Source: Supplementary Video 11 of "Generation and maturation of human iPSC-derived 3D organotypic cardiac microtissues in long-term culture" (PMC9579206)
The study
The authors differentiate human induced pluripotent stem cells towards heart lineages in a flat layer, dissociate them on day 15 and let them aggregate in low-attachment round-bottom wells without a scaffold. They keep these 3D microtissues for weeks to months and examine their cell types, structure, metabolism, contraction and responses to drugs.

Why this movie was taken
By file order it belongs to Videos 9-14, which accompany the doxorubicin toxicity test. Microtissues older than 50 days received plain medium, 0.1 or 1 µg/mL doxorubicin (a chemotherapy drug) and were filmed daily for 6 days. The available text does not give this clip's dose or day; by analogy with the earlier videos it may be the 0.1 µg/mL sample at the start, but this is unsure. It is one panel showing one microtissue in greyscale transmitted light on a confocal microscope at 37 °C, with no fluorescent marker. The methods give recordings equivalent to 60 frames per second for 15 s; no clock is printed. Scale bar 200 µm.

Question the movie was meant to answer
What movement, if any, does the microtissue show in this condition, how often and how regularly, and what do its shape and edges look like?

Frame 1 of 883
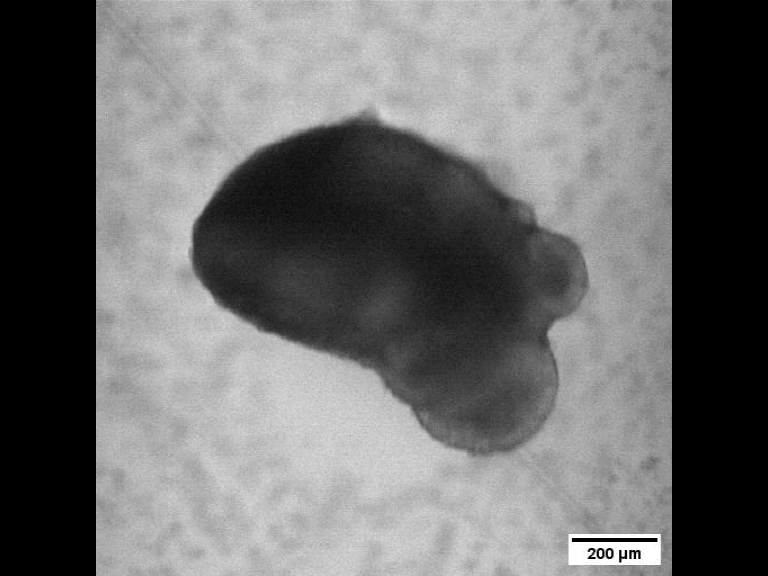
Human iPSC-derived heart-lineage cells have assembled themselves into this microtissue, nearly 1 mm long. In such tissues cardiomyocytes usually share space with stromal and endothelial- or epithelial-like cells, though nothing here is labelled to tell them apart. Pacemaker-like cardiomyocytes normally depolarise spontaneously, gap junctions pass the action potential on, and calcium entry triggers release from the sarcoplasmic reticulum, so sarcomeres shorten nearly together and the whole tissue twitches.

The main body is compact and thick enough to block most of the light, with a smooth, continuous edge. At one end it carries two large rounded lobes and a smaller bud; these pass more light and have a thin, defined rim, so they are probably looser or fluid-filled outgrowths bounded by a cell layer. Whether they contain muscle is unknown; they could simply be pulled along by the body. I see no widespread shedding or fraying, which suggests an intact tissue, but the opaque core could hide dying cells.

The experiment asks whether doxorubicin, which damages DNA through topoisomerase IIβ and injures mitochondria in cardiomyocytes, weakens or disturbs beating. This clip's dose and day are uncertain, and one still frame cannot show whether the tissue is contracting or resting, so this outline serves as the reference for movement.

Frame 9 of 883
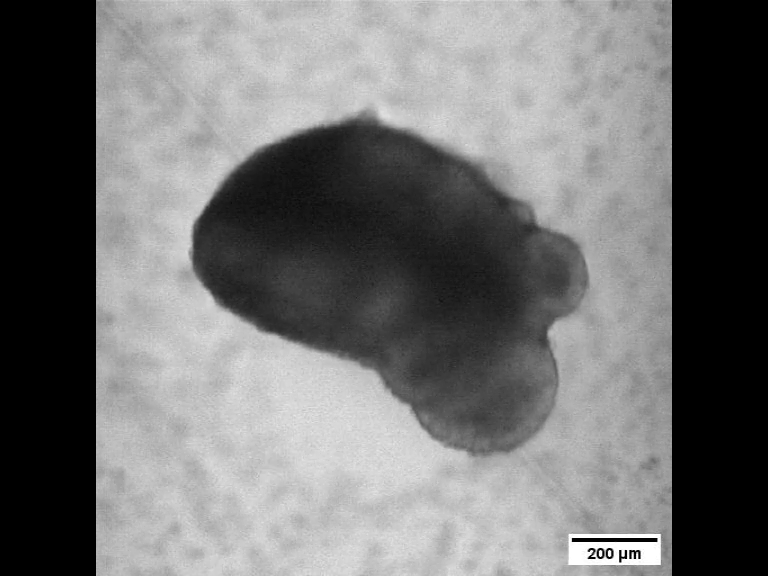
The microtissue stays essentially at rest over this interval, which lasts about 0.13 s if playback matches the 60 frames per second in the methods. Its long body, the notch between the two lobes and the thin lobe rims keep their positions. The lobe edges differ by at most a few micrometres in the latest frame, too little to call the start of a twitch. The patches inside the body that let more light through change only faintly, on the scale of frame-to-frame flicker, so they do not show muscle shortening.

This quiet spell fits diastole, when cardiomyocytes have pumped calcium back into the sarcoplasmic reticulum and out of the cell, and the sarcomeres are relaxed. Beats in human iPSC-derived cardiac tissues are commonly a second or more apart, so so short a pause cannot separate a normal gap from slowed or lost beating, and says nothing yet about doxorubicin.

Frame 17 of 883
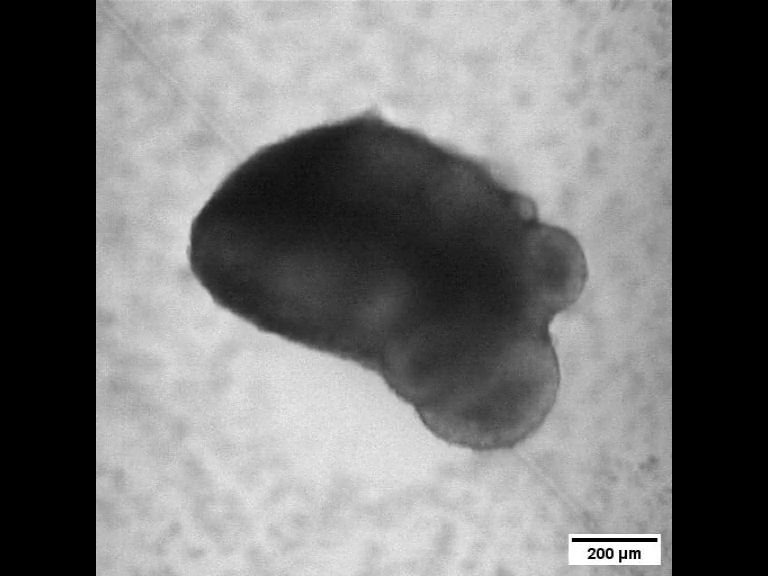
The microtissue contracts. It rests until about frame 11, then the lobes and bud jump together: the small lobe rises about 20 µm and the large lobe's far edge draws in about 12 µm, both peaking near frame 15, some 0.07 s after onset at the assumed frame rate. By frame 17 the small lobe is already coming down. The pointed projection on the bud-bearing flank is pulled about 10 µm toward the lobes, while the opposite end pushes outward by 4-5 µm; both start with the lobes but reach their furthest point slightly later, at about frames 17-19. The surroundings stay still, so stage movement does not explain it.

Cardiomyocytes shortening along one direction would make a tissue of nearly constant volume bulge elsewhere. The outline indeed becomes slightly shorter and wider, by about 1% or less, and turns by about a degree, so bending or tilting adds to the displacement. All regions start within about 0.03 s, as expected if action potentials spread through the tissue and trigger calcium release almost together, though neither is visible and the lobes may be moved passively by muscle in the body. Relaxation back to the resting outline has not yet appeared, so rate and regularity remain unknown.

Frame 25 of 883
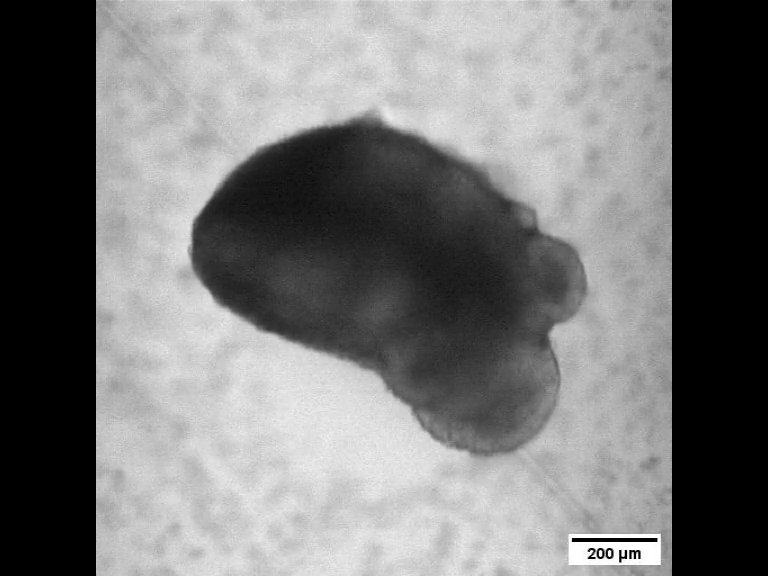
The microtissue's lobes reverse the movement seen at frame 17, which supports active, beat-like motion rather than slow drift. The large lobe's far edge moves roughly 12 µm away from the body and the opposite end of the body retreats about 3 µm, over about 0.13 s at the assumed frame rate. The surroundings stay still. The small lobe is already about halfway through its displacement by frame 20.

This is not a simple return to rest, however. The small lobe travels almost 30 µm and ends about 13 µm below where it started, the two lobes draw closer together, and the flank bearing the bud moves inward. Meanwhile the pointed projection is still about 7 µm from its resting place, toward the lobes. So part of the body is probably still shortened while the lobes swing down: a second region, or the main body, may be reaching peak shortening later than the first stroke. Elastic rebound or tilting could add to it. The large lobe's wider, finely creased clear rim probably reflects tilting or passive deformation of a thin wall. Rate and regularity still need further cycles.

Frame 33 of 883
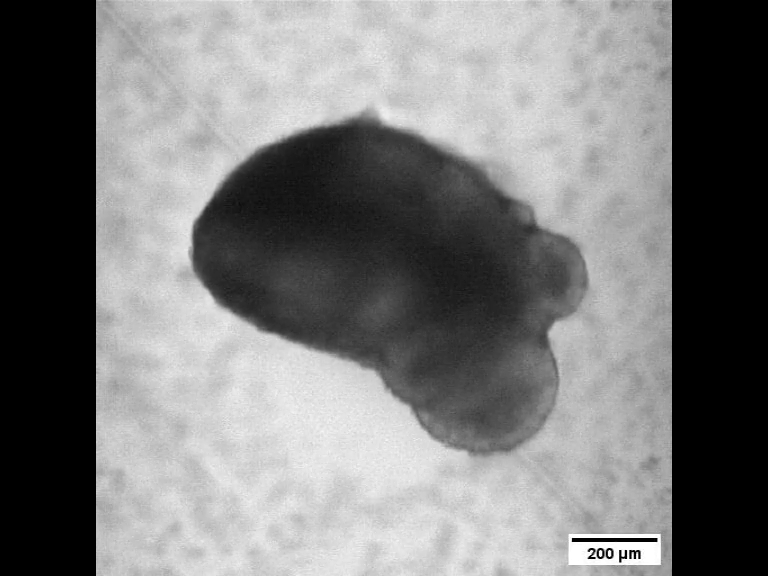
The microtissue is probably relaxing. The small lobe, now about 11 µm back up, and the large lobe's far edge, drawn in about 3 µm, are both close to where they started. The pointed projection on the bud-bearing flank, which stayed pulled toward the lobes while they swung down, slides about 6 µm back toward the opposite end and is almost home. So frame 25 caught a swing past the resting outline while part of the body was still displaced, which favours a late-shortening region that is now releasing over elastic recoil alone. The outline cannot settle this.

The recovery is regional. The projection was already drifting back before the lobes turned, the lobes barely move until frame 27 and shift mostly afterwards, and the opposite end stays almost still. The large lobe's rim creases fade, which fits a thin wall being passively bent and then released. Relaxing cardiomyocytes would be returning calcium to the sarcoplasmic reticulum, though this is not visible.

This looks like most of one beat-like cycle; a second is needed before rate or regularity can be judged.

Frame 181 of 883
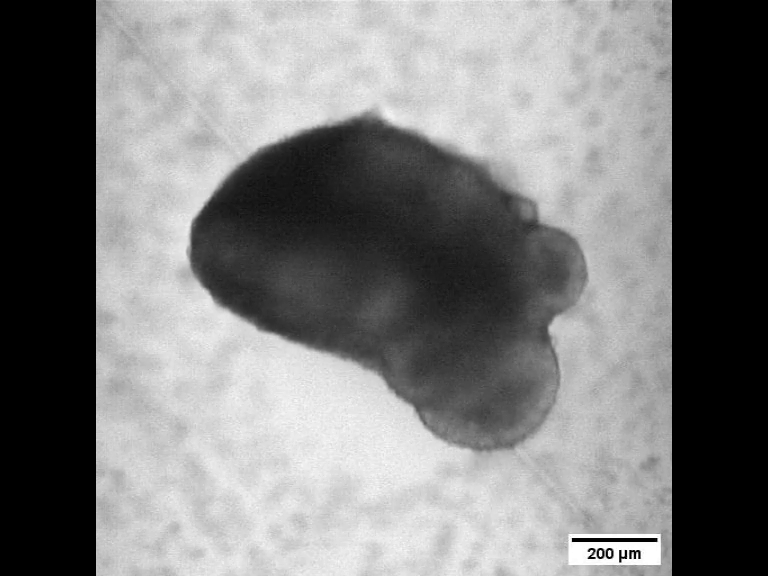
The microtissue is beating repeatedly. Each cycle repeats the sequence of frames 9-33: the lobes and bud jump up, swing past their resting position, settle, then rise again as the opposite end pushes slightly outward. This makes pacemaker-driven contraction much more likely than drift.

Five beats peak in this interval, at about frames 47, 81, 113, 145 and 177, so a cycle lasts roughly 32-33 frames, about 0.54 s or 110 beats per minute if playback matches the assumed 60 frames per second. My frame 9 expectation of beats a second or more apart was therefore too slow for this tissue. The outline stays nearly still for only about 0.2 s, so cardiomyocytes must clear calcium and relax quickly.

The upward jump is the fast part, taking about 2-4 frames, whereas the downward swing takes about 10. An abrupt start fits nearly simultaneous calcium-triggered shortening; the slower swing recurs in every beat, so it belongs to the beat, as later-shortening muscle, recoil or tilting. Frame 181 catches the lobes just past their peak. At rest between beats the body and rims keep the form they had near frame 33, with no visible swelling or shedding. Coordinated beating persists, but this says nothing yet about a drug effect.

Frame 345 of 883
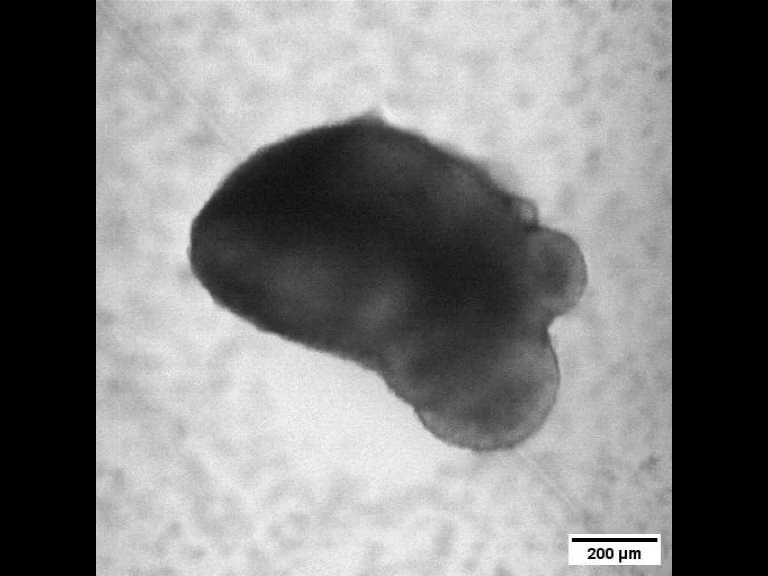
The microtissue keeps its beat: the lobes and bud jump up, drop, recover toward rest and hold nearly still before the next jump, in a cycle still close to 32-33 frames (about 110 beats per minute at the assumed 60 frames per second). Beats peak near frames 209, 243, 275, 307 and 341, so five follow the one at frame 177 within 164 frames, at intervals of 32-34 frames. This suggests a steady pacemaker and reliable conduction, with none missed or added.

The bud and small lobe sit a few micrometres lower than at frame 181 because they are slightly further into the same downstroke, so the tissue has not changed shape. The body, notch and thin lobe rims keep their form, with no visible swelling, shedding or build-up of shortening. Cardiomyocytes therefore probably still relax fully between beats, which requires calcium removal to keep pace. Doxorubicin injury usually develops over hours to days, so stability over about 2.7 s neither shows nor excludes a drug effect.

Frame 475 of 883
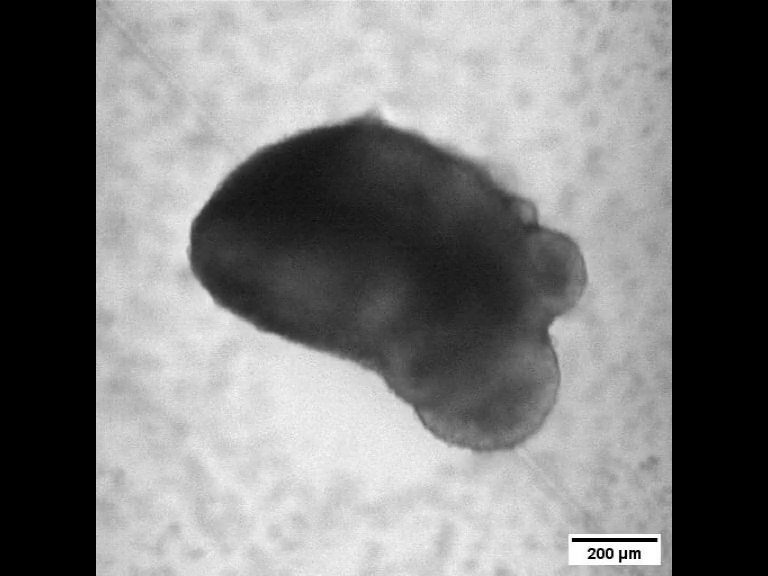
The microtissue keeps beating at the same pace, so its pacemaker activity and conduction look stable. The lobe and bud reach their high point near frame 471, 130 frames after the one at frame 341, with beats at about frames 373, 405 and 439 between: four cycles of 32-34 frames, or roughly 110 per minute at the assumed 60 frames per second.

The order of movement is also preserved. After the peak near frame 439 the small lobe and bud fall, fastest around frames 441-445, reach their lowest point near frame 449, recover, creep through a quiet phase until about frame 467, then jump up within 2-4 frames. Because the rise leaves abruptly from rest, it probably marks the start of shortening; the drop may be release with recoil or a second region shortening later. A recurring order suggests that excitation takes much the same route through the muscle each time.

The outline, notch and thin rims match those at frame 345, which falls at the same point in the downstroke, so I see no loss of relaxation or shedding.

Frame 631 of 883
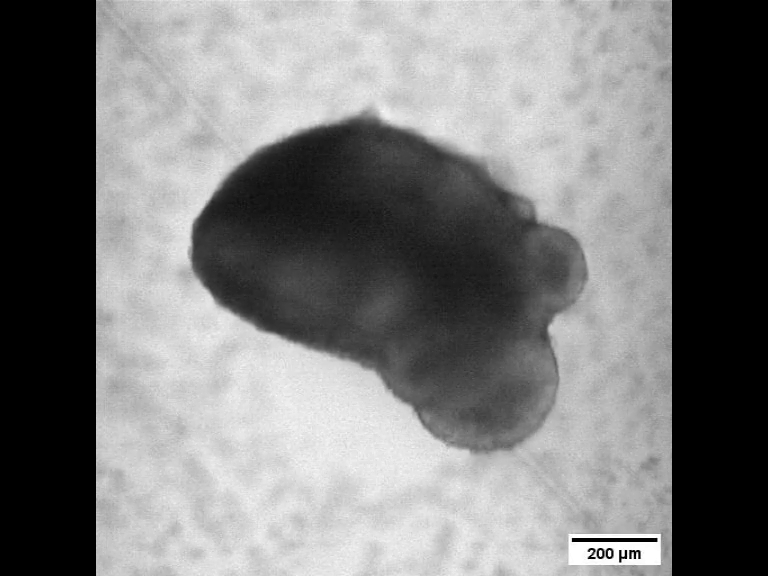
The microtissue is still beating at an unchanged pace, near 110 per minute at the assumed 60 frames per second. Beats peak near frames 503, 535, 567 and 601, again 32-34 frames apart, and at frame 631 the small lobe and bud are part-way up the next jump, having left rest after frame 629. That argues for a stable dominant pacemaker, with no irregular beat among them.

The sequence also repeats. The lobe and bud drop from frame 601 to a low point near frame 611, recover by about frame 619, then hold nearly still, with a slight upward creep, until the jump. The opposite end bulges by only about 4 µm; it starts to move with the lobe but peaks a few frames after it, which fits regions shortening or releasing in slight succession, though tilting could also contribute.

At matched phase (frames 475 and 605) the outline is almost identical. Cardiomyocytes therefore probably relax fully each time, with no sign of accumulating shortening, swelling or shedding.

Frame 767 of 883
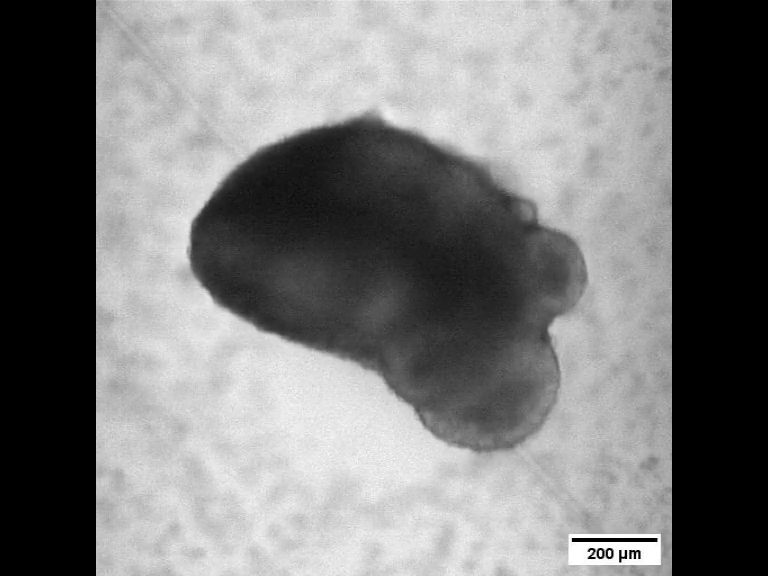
The microtissue keeps beating at about 110 per minute, with no visible loss of pace or coordination. The rise under way at frame 631 tops out near frame 633, and further beats peak near frames 665, 699, 731 and 763, still 32-34 frames apart. The clip's 883 frames match about 15 s at 60 frames per second, which supports that timing. This suggests a stable pacemaker.

In the last full cycle the lobe and bud fall from frame 731 to about frame 741, recover and creep upward until frame 759, then the small lobe jumps roughly 20 µm by frame 763. The rise is much quicker than the fall. Such an abrupt rise from near rest fits synchronous calcium-triggered shortening. It reverses at once, which is quick for relaxation alone, so recoil or later-shortening muscle probably contributes to the fall.

The opposite end again bulges a few micrometres, furthest just after the peak. The contour and lobe rims remain intact, giving no sign of toxicity over these seconds.

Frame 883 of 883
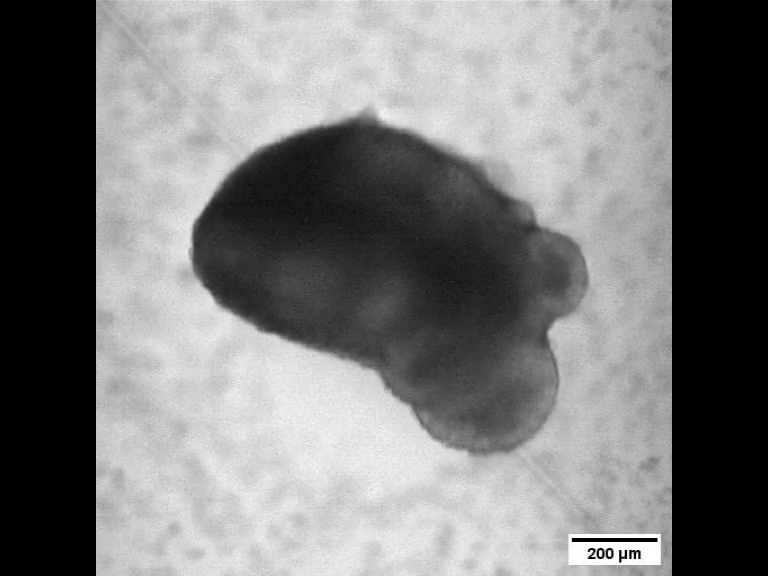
The microtissue ends the clip at rest between beats, with the same rhythm it had at the start. In the last beat the small lobe and bud creep slightly until frame 855, jump nearly 20 µm by frame 859, turn by about frame 861, then drop about 30 µm, mostly by frame 867. The small lobe reaches its lowest point near frame 871, rebounds over the next several frames and settles by about frame 881. The opposite end has drawn back a few micrometres from its bulge at frame 767, as expected at rest.

This peak comes 96 frames after the one at frame 763, with beats near frames 795 and 827 between. From the peak at frame 177 onward, the movement makes 21 cycles of about 32.5 frames, near 110 per minute, which suggests a stable dominant pacemaker and dependable conduction.

The outline matches frame 851, one cycle earlier, so cardiomyocytes probably still clear calcium and relax fully. Contour and rims remain intact. That fits an untreated tissue or one early in exposure, whatever the dose, but 15 seconds cannot reveal the slow injury doxorubicin causes.

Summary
This human iPSC-derived microtissue works as a small spontaneous heart muscle. Pacemaker-like cardiomyocytes probably depolarise, gap junctions spread excitation, and calcium-triggered sarcomere shortening deforms the tissue, although none of these steps is visible in transmitted light.

The tissue makes 27 beats, the first peaking near frame 15 and the last near frame 859. They are about 32.5 frames apart, or 0.54 s (about 111 per minute) at the assumed 60 frames per second. My early expectation of a second or more was too long.

In each beat all parts start moving within about 0.03 s. The small lobe jumps up about 20 µm in 2-4 frames, then falls over about 10 frames to a low point some 13 µm below rest, recovers, and creeps slightly upward before the next jump. The flank of the body, pulled about 10 µm toward the lobes, is still mostly displaced at that low point and returns only afterwards. So the downswing is probably not relaxation; it may be later or peak shortening of the body, with recoil or tilting added. Over 15 s the resting outline and lobe rims stay intact, with no swelling, shedding or accumulating shortening.

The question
The movie answers the movement question clearly. The whole microtissue beats spontaneously, at about 111 per minute if 60 frames per second holds, with no missed, extra or paused beats and a nearly constant stroke; variation of a frame or two would escape notice. Frame 1 shows rest, frame 25 the low point of the swing, frame 181 the lobes just past their peak, frame 631 the upstroke and frame 883 rest again. The tissue has a compact, smooth-edged body with two thin-rimmed lobes and a bud.

The drug question is answered only in part, because dose and day are not stated. The companion clips suggest a context. Videos 9 and 12 look like one tissue filmed twice, and matching scratches suggest that Videos 10 and 13, and 11 and 14, also share wells. If so, this clip is an early recording of the tissue in Video 14, which is rounder, ragged-edged, without these lobes, and beats at about 79 per minute. By order that could be the higher dose, but this is a guess. The tissue in Video 12, possibly the control, also slows relative to Video 9 (about 120 to 110 per minute) and looks rougher, so time in culture may contribute to such changes.

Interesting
First, each beat has two opposing phases, a fast upstroke and a slower, larger downswing. The outline shortens and widens slightly in the first, then lengthens and narrows slightly in the second as the lobes draw together. Two muscle regions may shorten in succession, or one contraction may be accompanied by recoil or tilting. The pattern is certain, the cause is not. Calcium or voltage imaging with regional motion tracking, then blebbistatin to stop movement while keeping excitation, would separate these.

Second, the small lobe creeps upward by a few micrometres before each jump. This could be slow elastic recovery, late relaxation or settling of the whole tissue. I am fairly sure of the creep and unsure of its meaning. Slower pacing would show whether it reaches a plateau, and calcium imaging would show whether calcium is still falling.

Third, the lobes transmit light and the large lobe's rim creases at frame 25. They may be fluid-filled, epithelial-lined outgrowths moved passively by the body. My confidence is moderate for passive bending and low for cell identity. Staining for troponin, epithelial and endothelial markers, plus optical sectioning and puncture, would test this.

